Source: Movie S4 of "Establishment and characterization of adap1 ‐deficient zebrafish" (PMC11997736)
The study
Adap1 encodes an ArfGAP protein with two PH domains. The authors used CRISPR-Cas9 to make two zebrafish lines with frameshift mutations in adap1 (uy70 and uy71), and examined their morphology, early movements, neural gene expression and adult behaviour.

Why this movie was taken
It is the wild-type reference for the touch test; companion movies show the two homozygous mutants. One wild-type embryo, 28 h after fertilization, is filmed in a single panel. The methods say the mechanical stimulus was delivered to the trunk with an eyelash and analysed with a high-speed camera; embryos were observed under a stereomicroscope. The thin dark tool entering from the right is presumably the one used for touching. The image is greyscale, with no fluorescent marker described. Frame rate, playback speed and scale are not given, and the frames shown carry no clock, scale bar or genotype label; the genotype comes from the caption. The file has 1200 frames but only about 120 distinct ones, so many are repeats.

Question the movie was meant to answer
How, if at all, does a wild-type embryo of this age respond to touch on the trunk?

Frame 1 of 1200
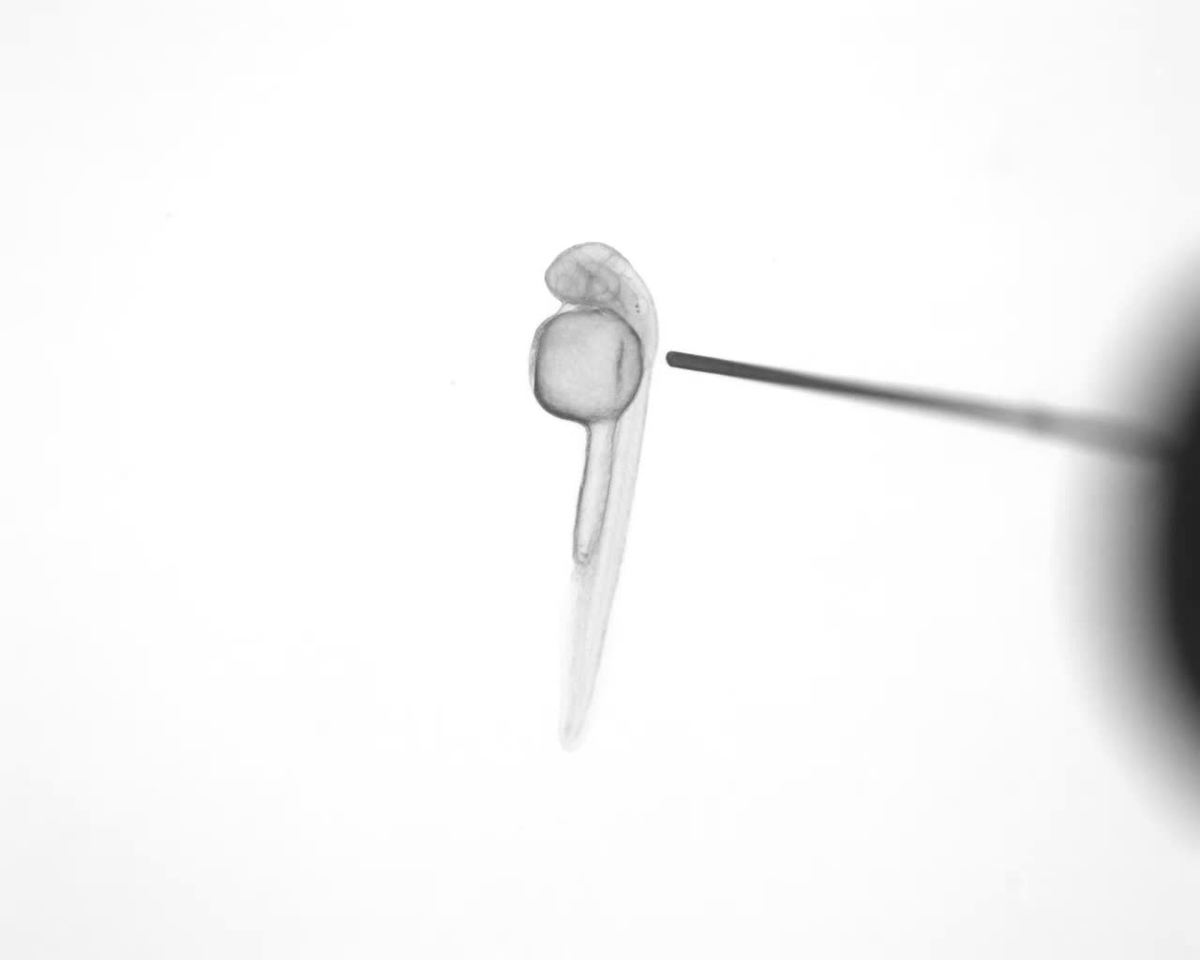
The wild-type embryo is at rest and already carries a simple touch-escape circuit, which the experiment is about to test. It has no chorion around it and lies on its side, with the head still curved over the round yolk and a straight trunk and tail behind the yolk extension. That straight axis shows that neither flank is in strong contraction, so any coil should stand out clearly.

From other work at about this age, Rohon-Beard sensory neurons spread free endings through the trunk skin, while trigeminal neurons cover the head. Touch makes them fire and excite spinal interneurons, some of which carry the signal across the midline (PMC4179717). Motor neurons then release acetylcholine onto the segmental muscle, typically bending the body away from the touch. From about 27 h this bend is fast and often followed by alternating tail flips. The hindbrain already receives touch signals, but at 30–34 h the turn away from a touch survives cutting the cord from the hindbrain, so spinal circuits may be enough (PMC4904276).

The tool tip sits just off the dorsal side of the anterior trunk, behind the ear, whose two otoliths appear as small dark dots. A gap is still visible, so the skin has probably not yet been touched. Spontaneous coiling is waning but can persist at this age, so a movement would need to follow contact to count as a response.

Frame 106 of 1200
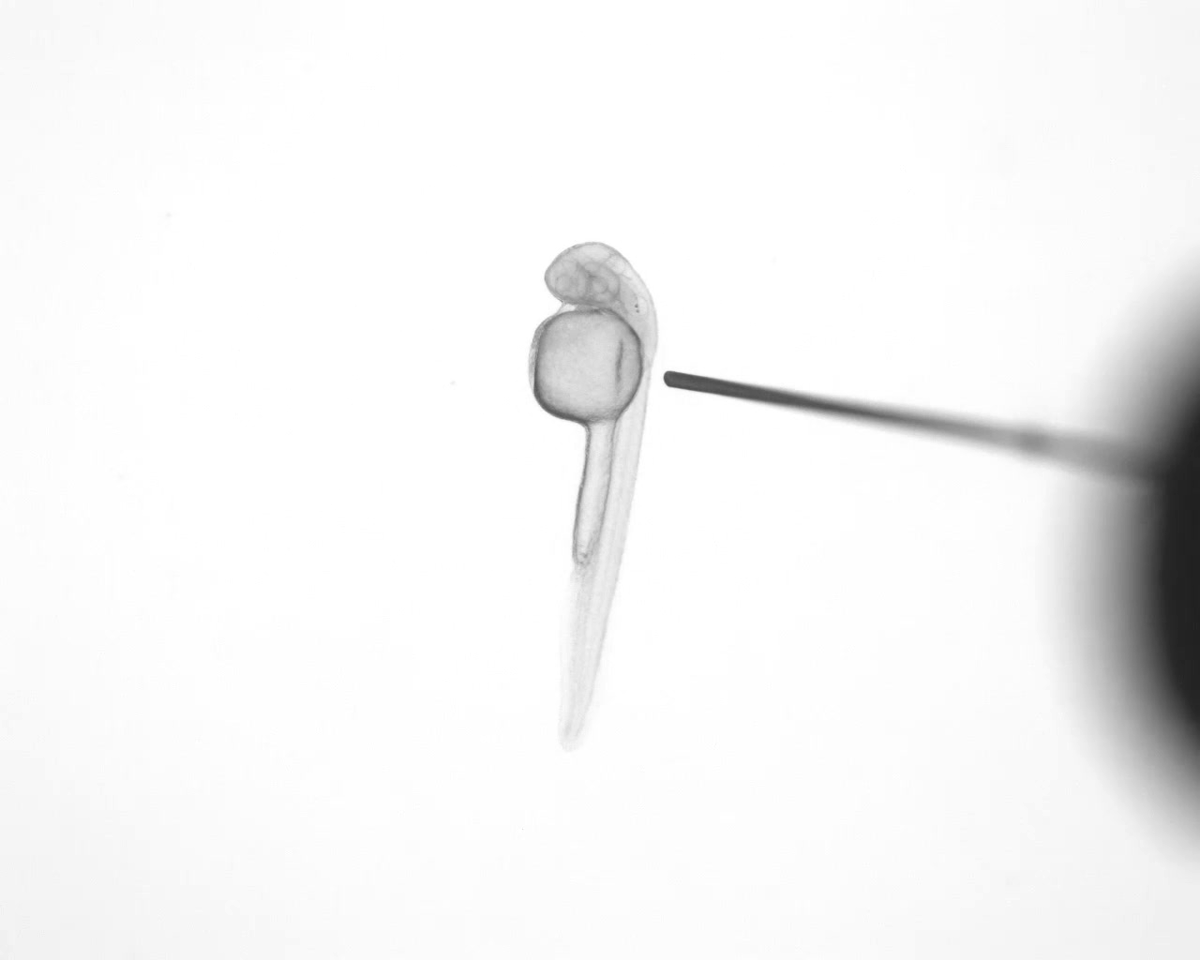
The embryo stays at rest, and its touch circuit has not visibly been engaged. Head, yolk and tail tip keep the same position throughout, so the trunk muscle produces neither a spontaneous coil nor a visible twitch. Only the tool moves, sliding slightly tailward along the back to lie beside the trunk at mid-yolk level. A narrow gap to the skin remains, with no visible dent.

This quiet fits a circuit that needs the skin itself to be deformed: Rohon-Beard endings lie within the epidermis, and from other work the lateral line that later senses water flow is not yet working at this age. Any water stirred by so slow a movement is probably too weak to make these neurons fire. The stillness gives a steady baseline, but with so few distinct frames and high-speed recording, it may cover too little real time to show that spontaneous coiling has stopped.

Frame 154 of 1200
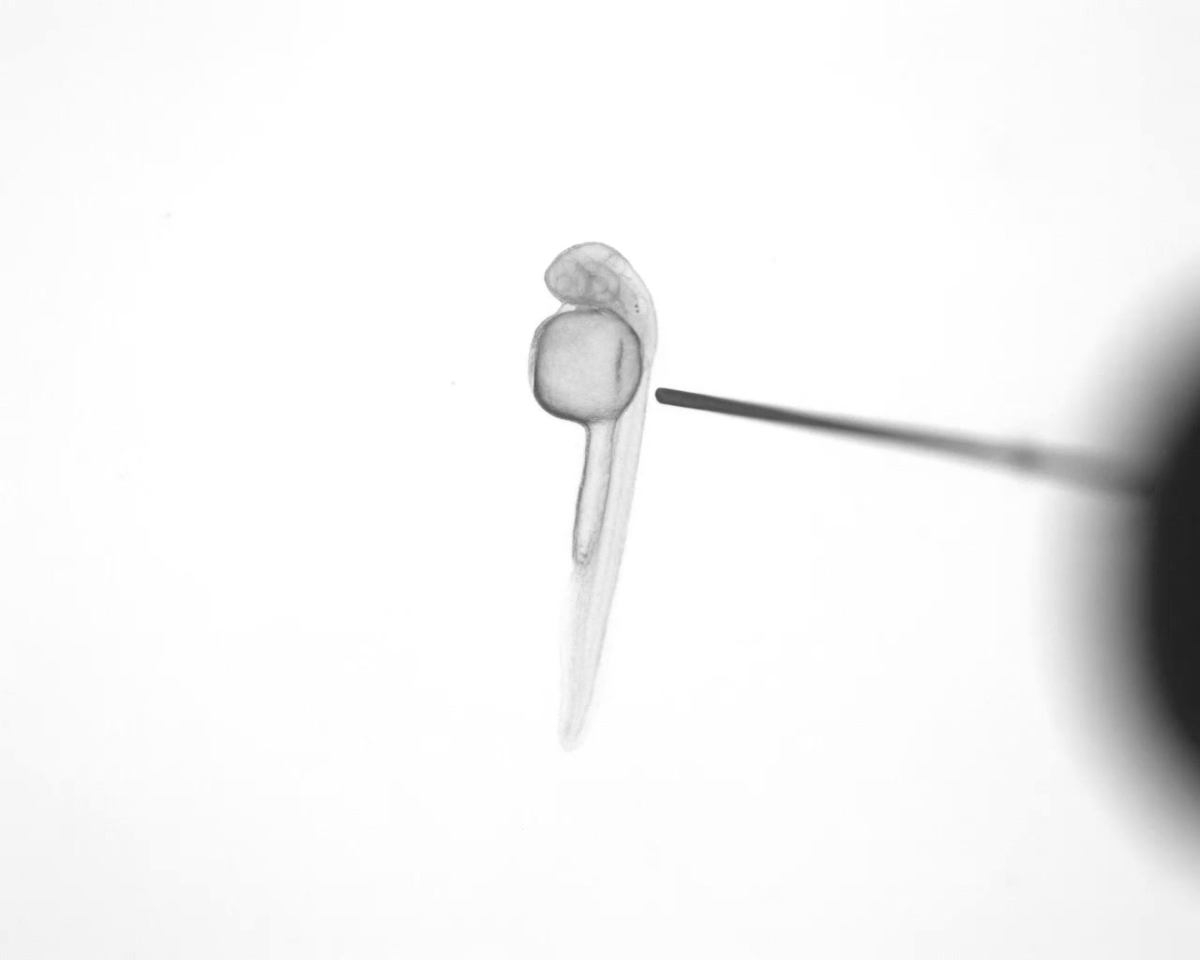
The embryo has still not responded: head, yolk, trunk and tail tip all hold their positions, so the trunk muscle is neither coiling nor twitching as the stimulus closes in. The tool tip has moved inward and a little tailward, and now pauses almost against the back of the anterior trunk, near the tail-side end of the yolk ball. Only a sliver of clear space separates it from the visible body edge, and the back is not indented.

Because the skin here is thin and transparent, a very light graze cannot be excluded. If the tip has already brushed it, the Rohon-Beard endings were probably not deformed enough to fire, or too few fired to bring the spinal interneurons to threshold. The simpler reading is that the skin remains untouched. Touch at this level should recruit Rohon-Beard rather than trigeminal neurons, since the tip is well behind the ear.

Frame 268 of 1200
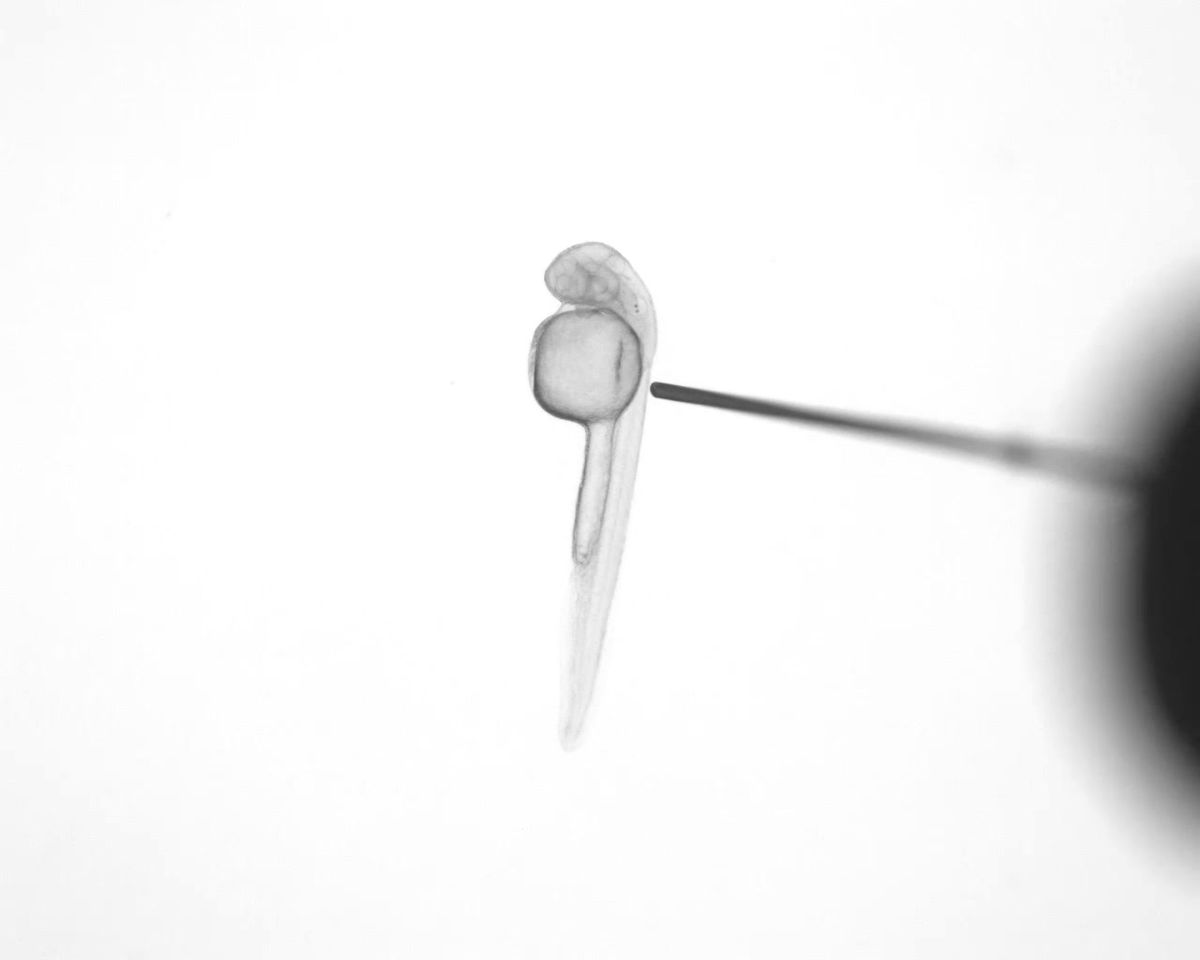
The embryo is still at rest, but its skin may now be at the point of first contact. The tool tip first hovers just off the back, slipping slightly headward and a little away, then makes a small final advance. It meets the visible edge of the back beside the tail-side half of the yolk ball, closing the sliver of space left earlier. The back is not dented and the axis is not pushed aside. Head, yolk and tail tip have not moved, so no trunk muscle contraction is visible.

If the tip is touching, Rohon-Beard endings there have probably been pressed too lightly, or too recently, to drive the motor neurons. From other work, this reflex is fast: in slightly older embryos, stimulating a single Rohon-Beard neuron starts a typical turn after about 30 milliseconds (PMC4904276), a delay high-speed recording could catch. The tip could also lie just above or below the skin, since this flat view cannot show depth. Stillness here therefore does not yet count as a failure to respond.

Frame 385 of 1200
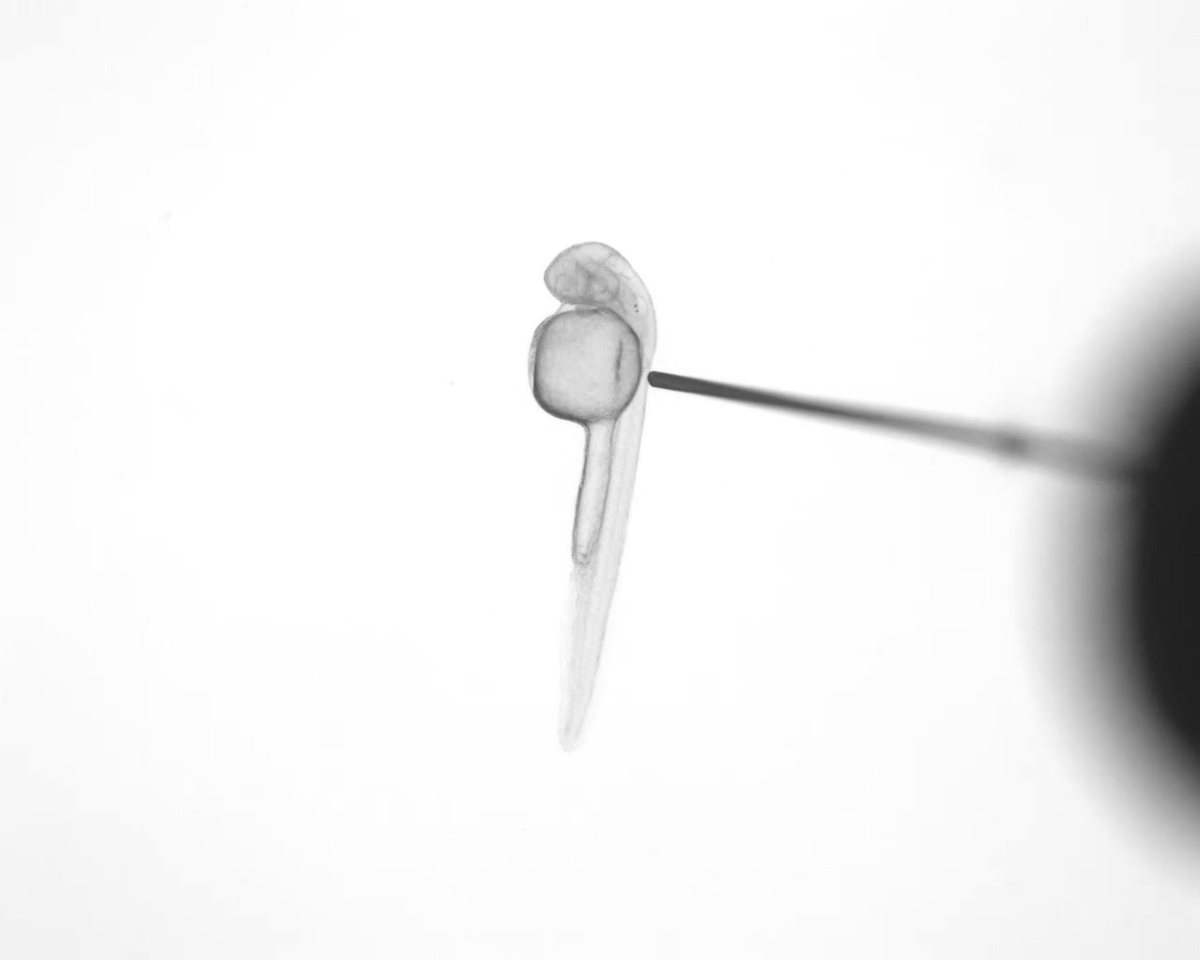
The embryo still gives no motor response, although the tool tip stays at the edge of its back. The tip drifts slightly headward along the anterior trunk and, by the end, edges inward until it lies flush with the body outline. Head, yolk and tail tip hold their places, and the back shows no dent or sideways push, so neither flank has visibly contracted.

This continued quiet makes the contact suggested in the last note less certain: the tip was probably just off the skin, or above or below it, or pressing too softly for Rohon-Beard neurons to fire enough to recruit the interneurons. Reflex delay is a weaker explanation the longer the stillness lasts, but it remains possible because this interval holds only about a dozen distinct frames at an unknown rate. A clear dent or displacement of the trunk would show that the stimulus had been delivered.

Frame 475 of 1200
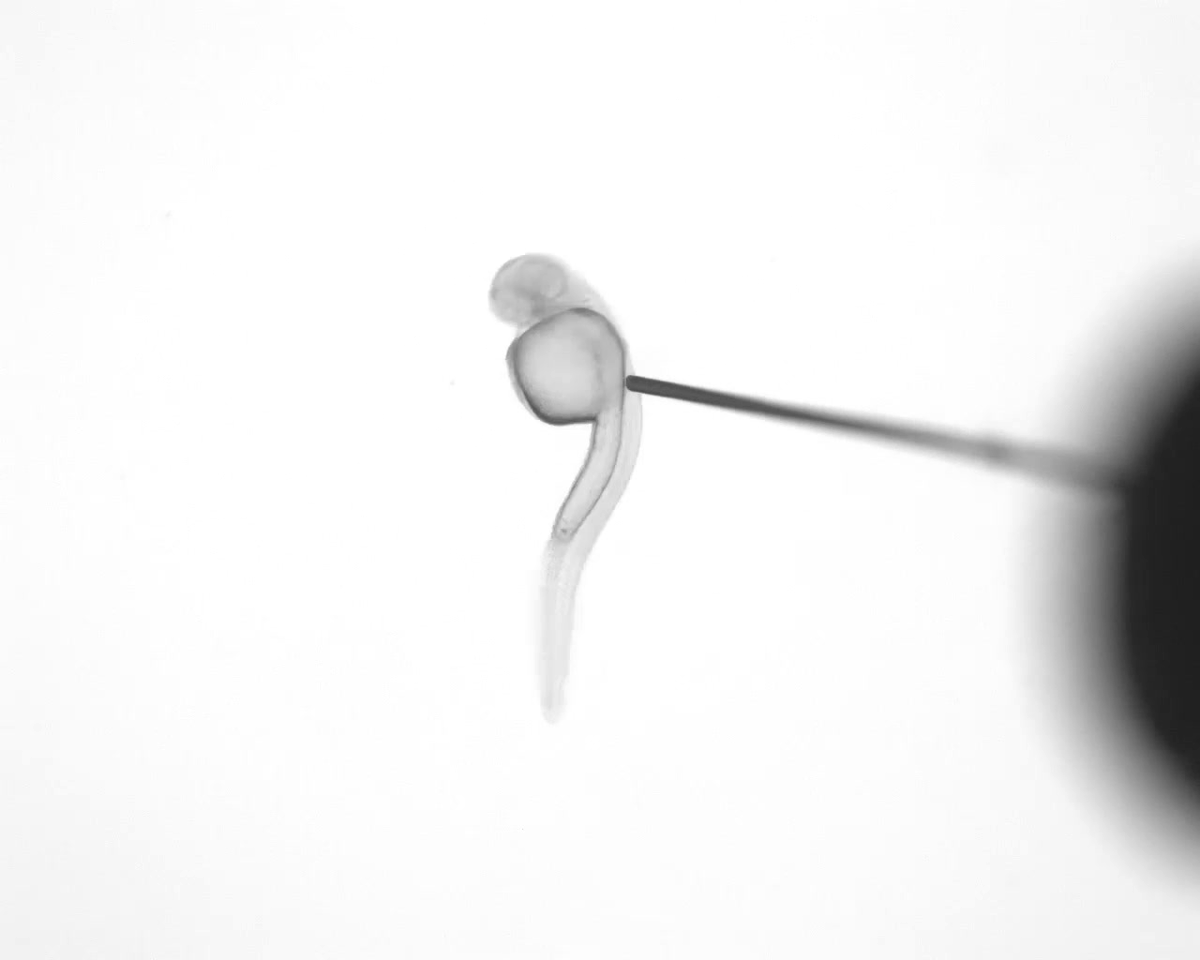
The embryo now responds: its trunk muscle has begun a contraction that follows a push from the tool. The tip first edges inward and tailward across the body outline without displacing anything. In the last two distinct frames before the bend, the head and yolk slide away from the tool by about 2–3% of the yolk's diameter while the tail stays put. This is the first sign that the tool is really pressing on the body. Then, in one step between distinct frames, the trunk curves along the yolk extension, the head swings away from the tool and the tail tip draws headward.

The push alone is an unlikely cause of the bend, because the tip barely advances in that step while the head moves more than half a yolk diameter, and the curve extends well beyond the contact point. Head and tail tip also lose focus and the body looks about 8% shorter, as expected if a fish lying on its side bends its flank out of the focal plane and begins to roll.

This is probably the first escape coil, driven by Rohon-Beard neurons through spinal interneurons and motor neurons. Its start right after the displacement favours touch over spontaneous coiling, though one event cannot exclude coincidence, and the contracting side is unclear.

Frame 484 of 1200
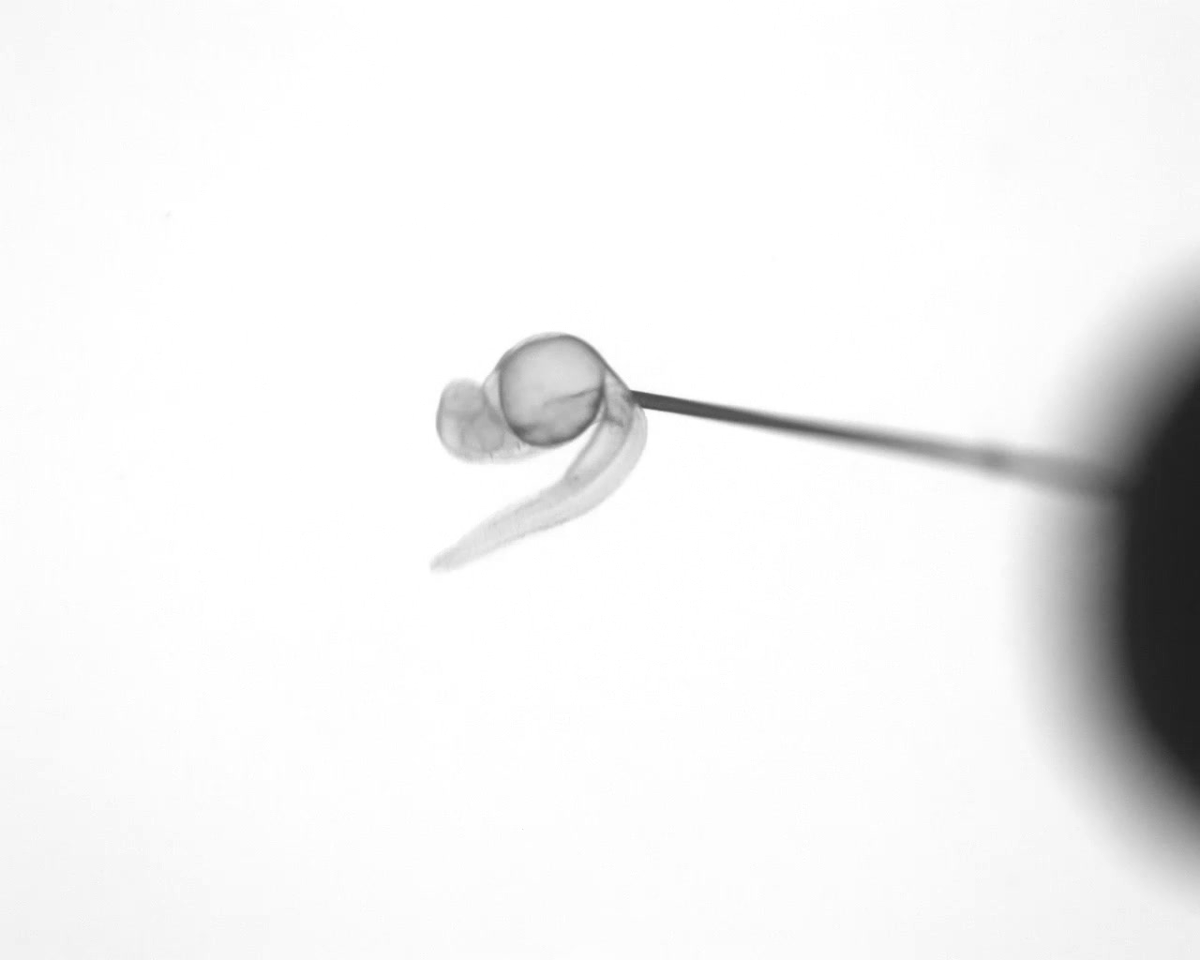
The embryo's first bend has become a full C-coil: one flank has contracted hard enough to fold the trunk around the touched region. The embryo holds the early bend, then within a single step between distinct frames the head and tail sweep toward each other on the side away from the tool, leaving their tips about a third as far apart as before. The tool tip barely moves, so the muscle itself must be supplying the force, which strengthens the earlier reading of an active contraction.

The fold is sharpest where the yolk ball meets its extension, and the embryo has rolled, with the trunk now crossing the yolk obliquely. That roll probably brings the sideways bend into view. The shortened flank lies on the inside of the curve, but left or right cannot be told. In other work, such coils arise when motor neurons along one side fire nearly together while crossed glycinergic inhibition silences the other side. No opposite bend or swimming has appeared yet.

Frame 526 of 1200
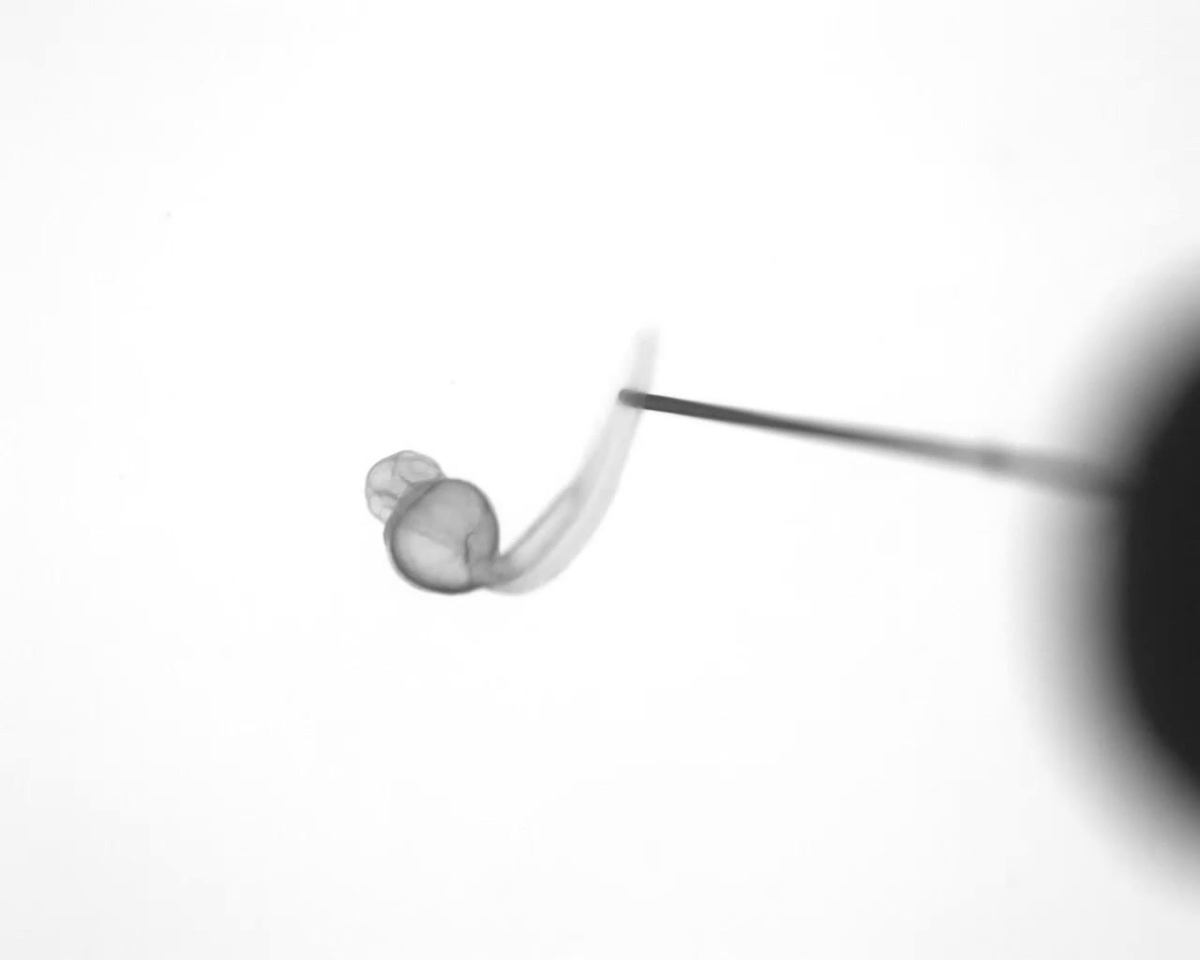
The embryo tightens its first coil, then unfolds and bends the other way, so its motor circuit has probably switched the active flank. The coil called full in the last note had not peaked: the tail first folds in beside the trunk and head. The trunk then straightens from the yolk backward while the tail keeps the original curve, and a new bend of opposite sense appears just behind the yolk. This order suggests a head-to-tail bending wave, though rolling could partly mimic the reversal.

In other work, crossed glycinergic inhibition keeps the flanks in alternation, while excitatory drive to each side starts the next bend. The yolk travels more than its own diameter away from the nearly still tool, so the coil and unfolding displace the body as an escape should. The tail now crosses the tool, which may restimulate the skin or provide something to push against. Two opposing bends do not yet establish sustained swimming.

